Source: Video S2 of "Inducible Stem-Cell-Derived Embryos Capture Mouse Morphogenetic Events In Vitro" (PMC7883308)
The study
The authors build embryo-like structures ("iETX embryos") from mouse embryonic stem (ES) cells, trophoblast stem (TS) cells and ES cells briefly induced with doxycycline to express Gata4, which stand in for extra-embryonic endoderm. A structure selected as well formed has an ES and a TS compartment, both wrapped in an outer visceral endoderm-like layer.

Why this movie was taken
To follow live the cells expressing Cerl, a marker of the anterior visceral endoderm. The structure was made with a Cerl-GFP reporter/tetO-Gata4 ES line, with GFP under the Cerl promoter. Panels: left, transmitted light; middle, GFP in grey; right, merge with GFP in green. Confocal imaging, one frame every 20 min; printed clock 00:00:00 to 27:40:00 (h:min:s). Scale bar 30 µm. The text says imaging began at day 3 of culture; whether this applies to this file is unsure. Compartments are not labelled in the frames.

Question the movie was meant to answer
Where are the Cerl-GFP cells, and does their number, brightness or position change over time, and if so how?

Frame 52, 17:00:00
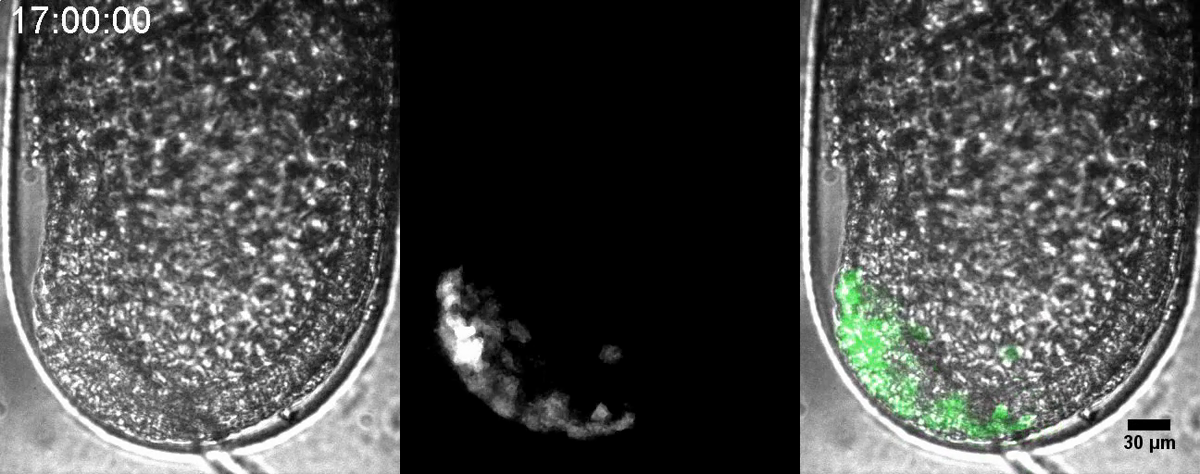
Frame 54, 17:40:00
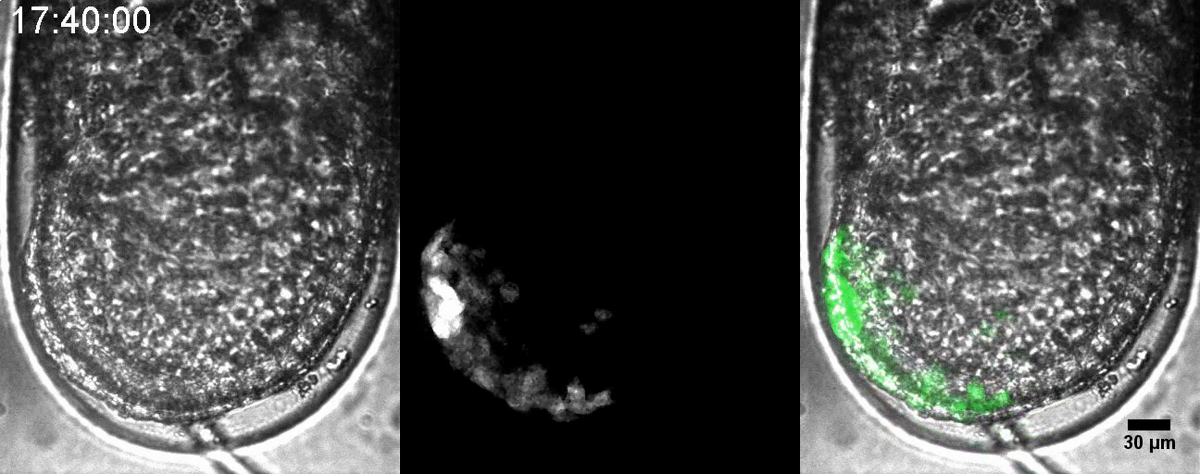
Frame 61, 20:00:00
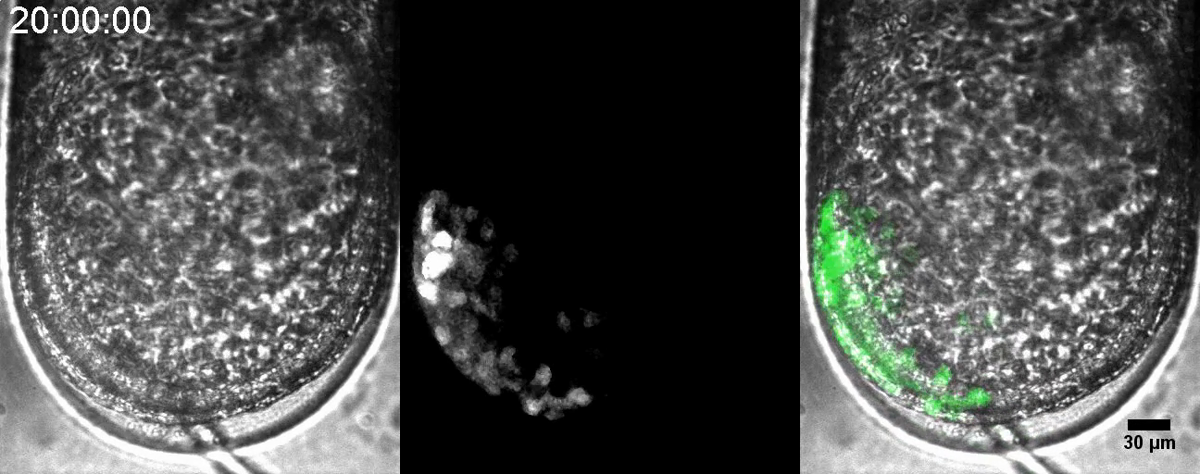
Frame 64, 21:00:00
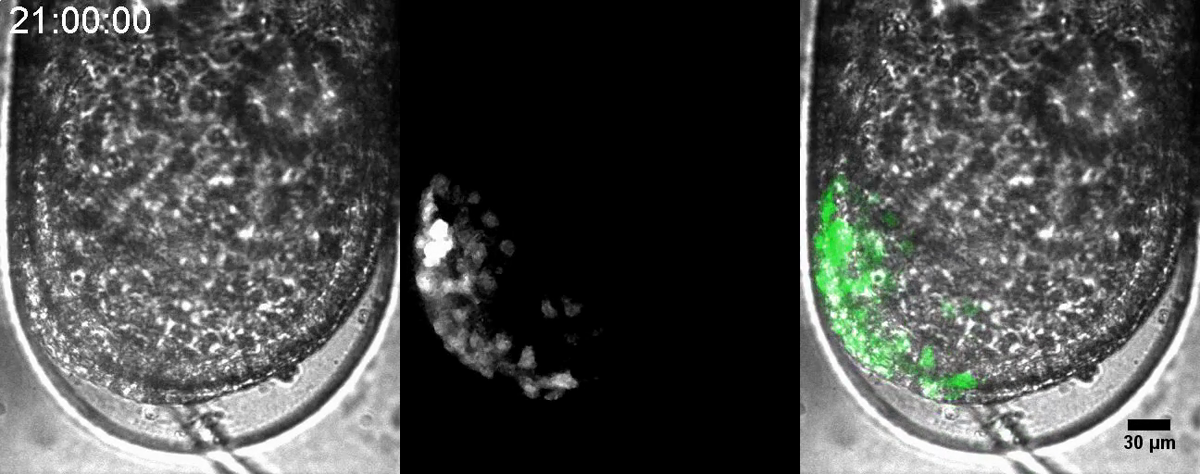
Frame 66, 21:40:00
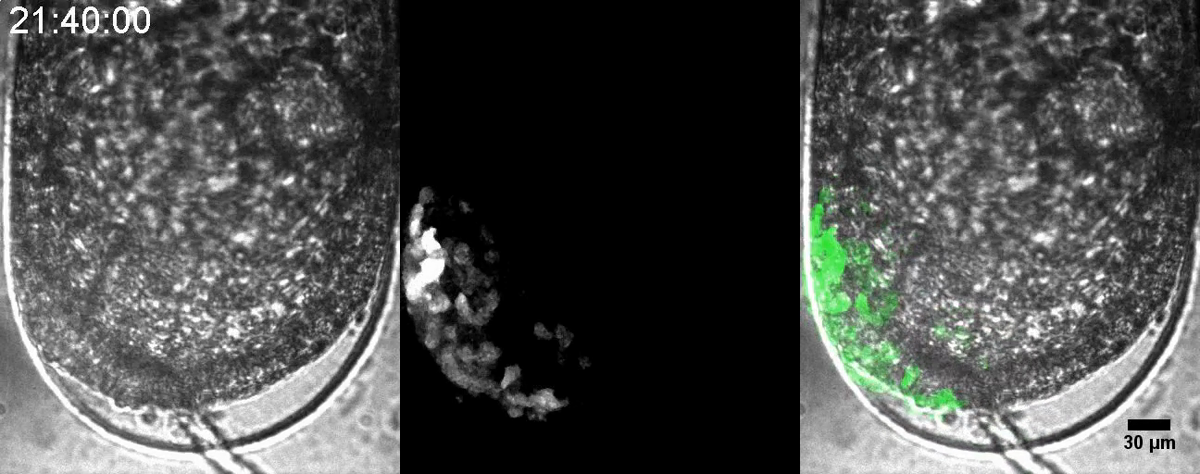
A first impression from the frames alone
The distal lobe repeatedly pulls off the wall quickly and refills slowly, like inflation and leak cycles. Seen: the gap is nearly absent at 17:00, opens by 17:20-17:40, narrows until about 20:20, is wide again by 21:00, and closes by 23:40. It reopens by 24:00, is widest near 25:00, is nearly closed at 26:40 and slightly open again at 27:40. Openings take about one or two 20-min steps and closings about 1.5-2.5 h, with roughly 3-3.5 h between openings. The earlier notes treat each event alone as tilt, retraction or bulging. The oval body near the former waist hardly moves during the 24:00-24:40 retraction, which argues against a slide of the whole structure. Known: fluid-filled epithelial cysts and blastocysts can swell slowly and collapse suddenly through leakage or mitotic opening of junctions. Inference: a hidden lumen may fill and leak, or the VE-like epithelium may contract in pulses. Rocking in the well and changing focal plane are rivals, and three or four cycles do not prove a rhythm.

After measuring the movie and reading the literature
Embryo model's tip repeatedly pulls back, then refills
In one lab-grown mouse embryo model that had filled its well, the rounded tip drew back from the well wall about every three and a half hours (three full cycles and the start of a fourth), pulling back faster than it returned, for a reason the movie cannot show.

The cause cannot be settled from this file: the tests that would show a leaking cavity need 3D volume or a lumen marker, and two indirect tests came out against or empty.

What is seen: an embryo-like structure made from mouse stem cells grows until it fills the rounded end of its well. From about 17:00 its distal surface pulls off the wall and creeps back, in three full cycles plus the first frame of a fourth. I registered every frame to the gel outside the well. It is still to about a pixel apart from one stage step at frame 67 and a disturbance at 66, neither at an opening. On the flank without Cerl-GFP the gap runs 0, 19, 11, 30, 7, 36, 14 um, with openings 10-11 frames apart, about 3.5 h. The two large retractions run at 22-28 um/h, their refilling at about 9 um/h. The largest takes 80 min, longer than first described.

What is inferred: in the second and third openings flow is strongest at the tip and fades upward in all six frame steps, which suggests shortening of the lobe. But the first opening and the refilling step analysed are nearly bulk motion, the GFP flank shifts together, layer thickness does not cycle, and no cavity is visible. Loss and regain of lumen volume (38%) and slipping or rolling of a jammed, growing structure (37%) are about equal; pulsed contraction is 20%. Two unwedged structures show no such cycles by eye, a weak control.

A side result: Cerl-GFP cells on the other flank advance by more than 4.5 um in 6 of 9 opening steps but 2 of 21 others. About half of their advance falls in openings. The effect weakens to p = 0.055 without the first step and 0.10 in the last 17 steps, and GFP edge and centroid show small backward moves. It is a lead about one structure, relevant because Video S4 and Fig. S3F(2) track cells in this same one.

The paper does not report the cycles in the passages and figures I saw: Fig. S3D stops at 18:20, and 'inflating' structures appear only as a shape class. The nearest known result is inflation and sudden collapse of organoids (PMC7903752), with Hydra spheroids and blastocysts alongside. What remains new is the occurrence in one ETX-type embryo model; no search found it described.

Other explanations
1. Jammed growth with stick-slip, rolling or tilt (about 37%, essentially equal). For: cycles seen only after the structure fills the well (from about 16:00); first opening nearly uniform; GFP flank shifts together and does not slide back on refilling; gap one-sided; no cycles by eye in two unwedged structures. Against: graded flow in openings 2 and 3; the oval body's net vertical shift is about 10 px in frames 72-76 while the gap opens about 41 px, though that body moved sideways too (net about 13 px) and its matches are moderate (r 0.48-0.70). Needs 3D imaging; cannot be run.
2. Active pulsed contraction (about 20%). For: 40-80 min retractions. Against: no measure of contractility; layer depth profile does not cycle with the gap. Needs myosin imaging or inhibitor; cannot be run.
3. Stage, focus or editing artefact, or handling/temperature (about 5%). Against: registration and flat texture. A small focus change does accompany the first opening.

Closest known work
Nearest opened: PMC7903752 (passages): organoids inflate, suddenly collapse and expand again, modelled as osmotic filling and rupture. Same: sawtooth size cycles in a mammalian 3D culture. Differs: free cysts with measured lumen, no embryo model, no wall.
PMC8664257 (passages opened): Hydra spheroids, osmotic inflation, rupture, deflation, linked to patterning. Differs: organism, measured 3D radius, tested mechanism.
PMC11247853 (passages opened): human blastocysts collapse once or repeatedly; first collapse about 24-25% shrinkage, recovery about 1 h. Differs: stage, visible cavity.
PMC7883308 (source, passages opened): inflating iETX as a shape class only.
Seen in search listings only, not opened: PMC10811479, PMC6353907, PMC6553843.
What is left as new: repeated retraction and refilling in an ETX-type embryo model, in one structure, cause unknown. No search hit described it.

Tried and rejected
First gap detector returned zeros; replaced by wall-registered ray measurement. Single rays are noisy and some give zero where a gap is visible, so medians are used. Lobe outlines in frames 1-52 leaked into the well wall, so cycles before wall contact were not tested; a 28 px upward jump of the tip at frame 5 goes with the waist and is not counted. Outlines of mmc2 and late mmc6 leaked. Wall thinning on refilling: not shown. Regular rhythm: only three intervals, no claim of a clock. My earlier wording that GFP cells advance 'mostly' in retractions was dropped; it is about half.

